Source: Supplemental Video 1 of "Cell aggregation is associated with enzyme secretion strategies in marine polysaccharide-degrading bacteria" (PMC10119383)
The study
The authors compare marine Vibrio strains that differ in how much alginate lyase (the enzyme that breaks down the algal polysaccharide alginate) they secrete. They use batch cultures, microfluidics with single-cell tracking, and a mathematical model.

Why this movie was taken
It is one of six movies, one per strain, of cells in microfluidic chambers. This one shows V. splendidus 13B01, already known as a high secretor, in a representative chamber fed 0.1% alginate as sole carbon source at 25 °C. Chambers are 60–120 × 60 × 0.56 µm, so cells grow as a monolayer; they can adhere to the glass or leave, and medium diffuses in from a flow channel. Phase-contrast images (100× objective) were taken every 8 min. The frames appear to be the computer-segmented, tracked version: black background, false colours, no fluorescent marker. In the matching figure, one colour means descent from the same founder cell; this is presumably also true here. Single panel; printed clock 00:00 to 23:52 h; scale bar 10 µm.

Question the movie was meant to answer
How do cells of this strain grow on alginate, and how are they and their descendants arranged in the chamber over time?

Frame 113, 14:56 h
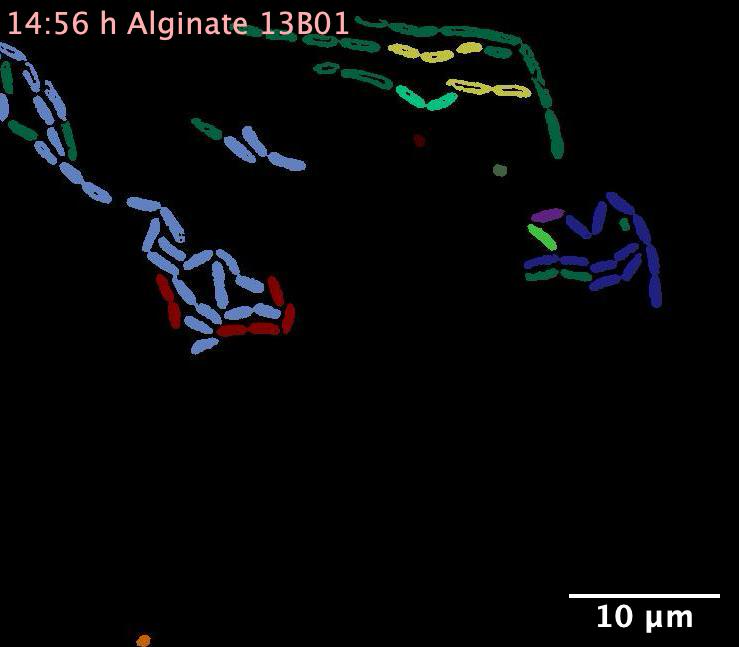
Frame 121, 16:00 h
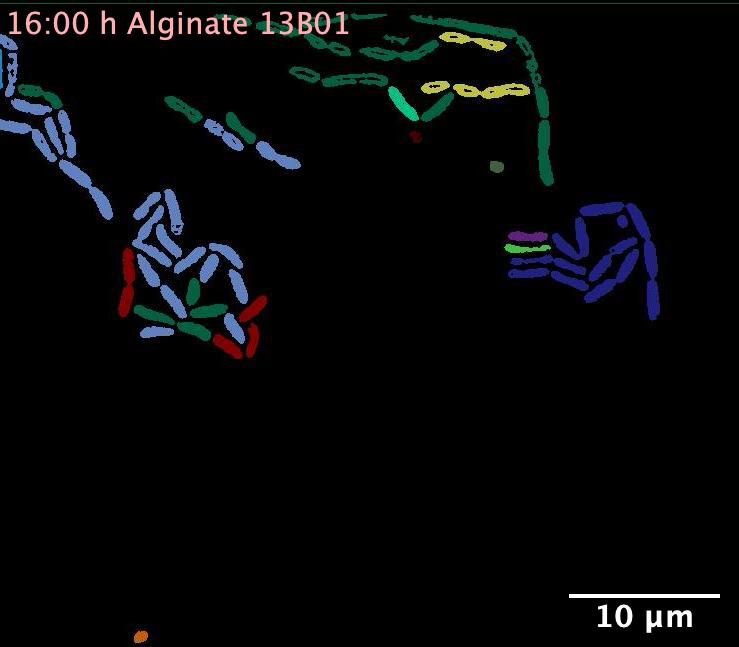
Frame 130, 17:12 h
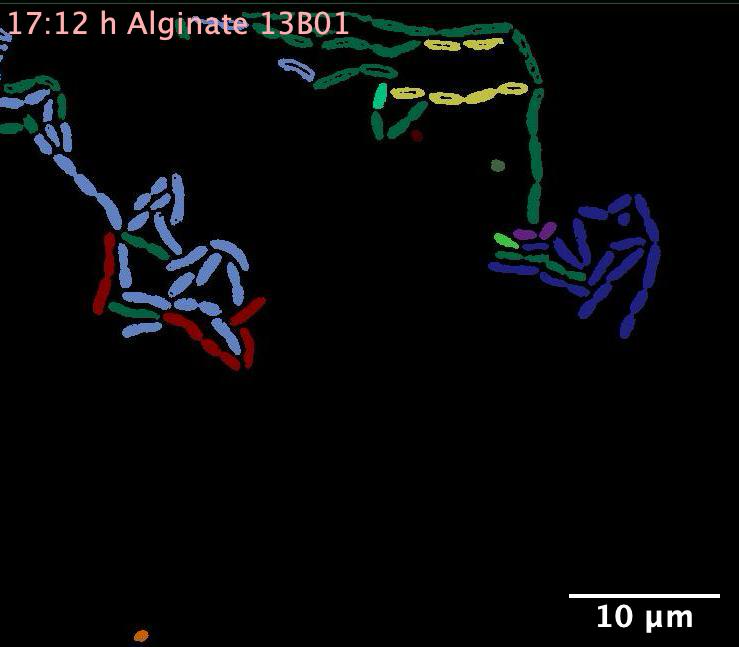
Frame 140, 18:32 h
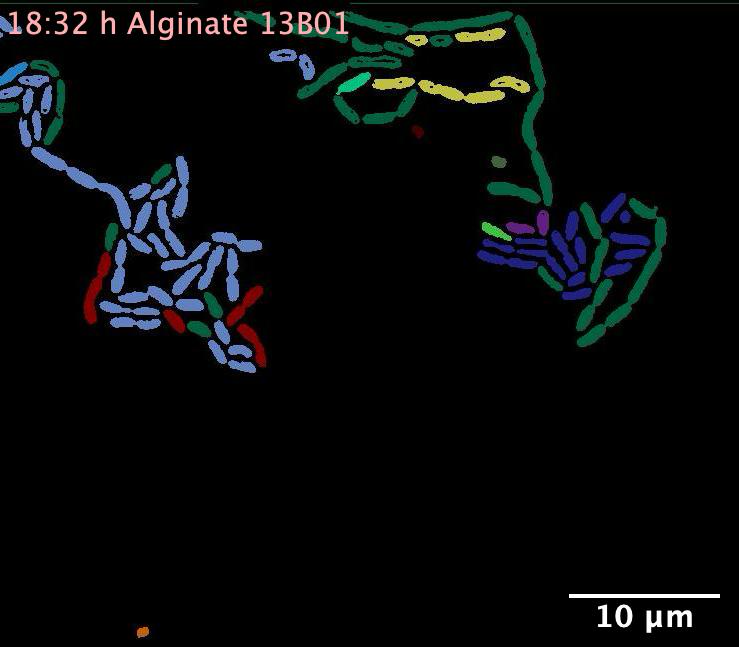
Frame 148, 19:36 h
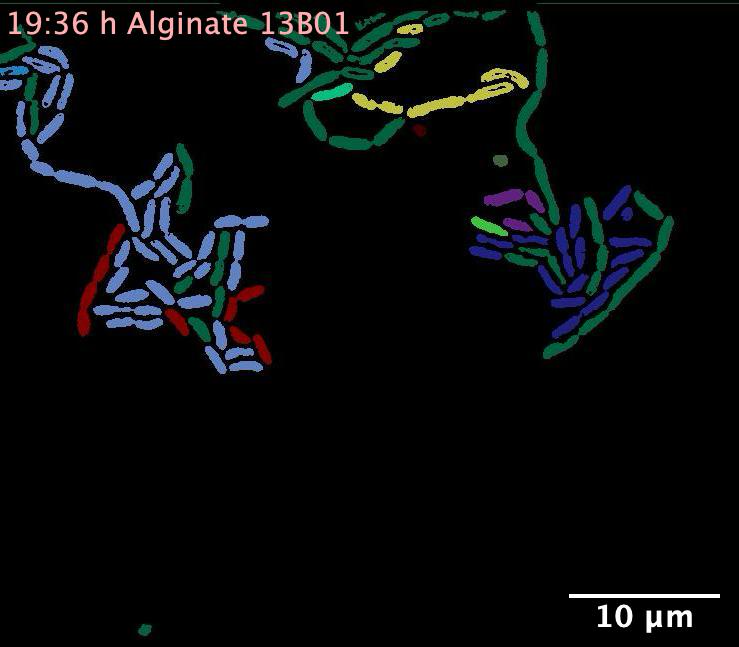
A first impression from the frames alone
Arrivals of lone swimmers stop as well as departures. Seen: from about 01:20 to 12:56 lone rods and pairs keep appearing in empty spots and vanishing. After the two lone rods vanish by about 13:20, the sampled frames show no new single rod settling in the open area for over 10 h, although total cell number is much higher. Inference: the change near 13 h looks like a population-wide loss of motile or planktonic cells, not only stronger grip inside clusters. Washout of the feeder population, a flow change or a blocked inlet could give the same picture.

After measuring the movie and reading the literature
Visiting cells vanish as linked bacteria take over
In the one filmed chamber of the marine bacterium Vibrio splendidus 13B01 feeding on alginate, all 75 counted visits by lone cells or pairs to open space came in the first 12.5 hours and none in the last 11, while attached, end-to-end linked cells kept growing.

Vibrio splendidus 13B01 begins this movie as a few attached cells in a shallow chamber fed alginate. For half a day the open floor is a place of traffic: rods and dividing pairs settle, mostly for a single 8-min frame, and are gone. Then the traffic ends.

The cause cannot be tested here, because raw images, flow records, the feed channel and the other six chambers are not available. The event itself can be counted. Of 75 lone arrivals away from the crop edge, the last came at 12:24 and none in the following 86 frames. The last lone pair had left by 13:20. The floor stayed 63-79% open while cell cover nearly tripled. The first reader's observation is right, with corrections: the decline is gradual from 10-11 h, and losses go on as linked groups, for example at 16:08-16:24. Cover also grows more slowly than the single-cell rates plotted in Fig 4, so residents may still be leaving.

What changed among the cells that stayed? The share linked end to end climbs from about 0.13 before 8 h to 0.62 at 12-14 h, against 0.26 with shuffled orientations, and then holds near 0.5. Residents also move less: their overlap between frames rises from 0.68 to 0.86-0.89. I therefore favour daughters staying linked and attached, so that the supply of free cells dries up. That step is inference, and one comparison speaks against it as a sufficient cause: strain 9ZC13 is linked beyond shuffle and still receives visitors. A change of flow in the shared channel fits nearly as well. Loss of motility is possible but swimming is not resolved, and another Vibrio swims more when alginate is digested.

Across the other five movies, 12B01 also has no inner arrival after 9:12, though it later fills its field; the other four strains keep receiving lone cells, 24 to 52 each after frame 98. The counting method thus works late in a movie. With one chamber per strain, a species trait is only a hint.

The paper plots resident numbers and infers greater dispersal in high secretors, but I found no time course of visits or leaving in its text, Figs 3-5 or the supplement text. Nearest in print is frequent attachment and detachment in 13B01 aggregates in flasks; daughters staying together on a polysaccharide is known in Caulobacter. What remains new is a timing: lone-cell exchange closing at half a day in one chamber. The same count in all seven chambers, with flow records, would settle it.

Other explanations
(a) Flow, inlet or washout change removing the free population without change in the cells: about 30%. For: seven chambers share two channels; 12B01 loses visitors by 9-10 h and 1F111 drops from 55 to 8 per 2 h at 10 h, but whether strains shared a chip or clock is not stated in what I read. Against: residents calm down and link as well and growth continues; visitors persist in four other strains. Untested: no flow record. (b) Population-wide loss of motility: about 20%. For: arrivals, departures and resident movement decline together. Against: swimming is not resolved at 8 min; ZF270, a different Vibrio species, swims more on digested alginate, and digestion products may build up here. Untested: no reporter or fast imaging. (c) Segmentation or curation artefact: about 5%. Against: debris dots and late fragments are still drawn, and the same counting code finds late visitors in four other movies; raw images not checked. (d) No open space: rejected, 63-79% open. (e) Chance: rejected.

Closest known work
Nearest: PMC6792450 (opened), same strain 13B01 on alginate in shaken flasks, cells continuously rearranging through frequent attachment and detachment. Same: exchange of cells on alginate. Different: no end of exchange in the passages read. Left as new: in 1 chamber under constant feed, lone-cell visits end at 12:24 while space remains. PMC8397785 (opened): Caulobacter on xylan forms microcolonies because daughters do not disperse; medium-driven. PMC11493405 (opened): ZF270 disperses and swims on digested alginate; imposed switch, opposite direction. PMC13367819 (opened): 12B01 groups on alginate; no exchange time course in the passages read. PMC10119383: source, opened. PMC5491521 and PMC6029103 (reversible and firm attachment): search hits only, not opened.

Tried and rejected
Crowding: open area measured. Chance. Repeated frames or splices: no frame difference near zero, nothing unusual at frames 94-104; clock even in frames 94-106. Blind detector: it finds late visitors in four other movies. Leftover inoculum as sole source: 47 of 75 visits at 6-10 h. Longer stay as the cause: 8 of 10 late visitors (frames 76-98) seen in one frame. Calm as a by-product of missing visitors: rejected by residents-only overlap. Linkage as a sufficient cause across strains: not upheld, because 9ZC13 is linked and still receives visitors. First multi-movie count failed by script error, redone in a check.

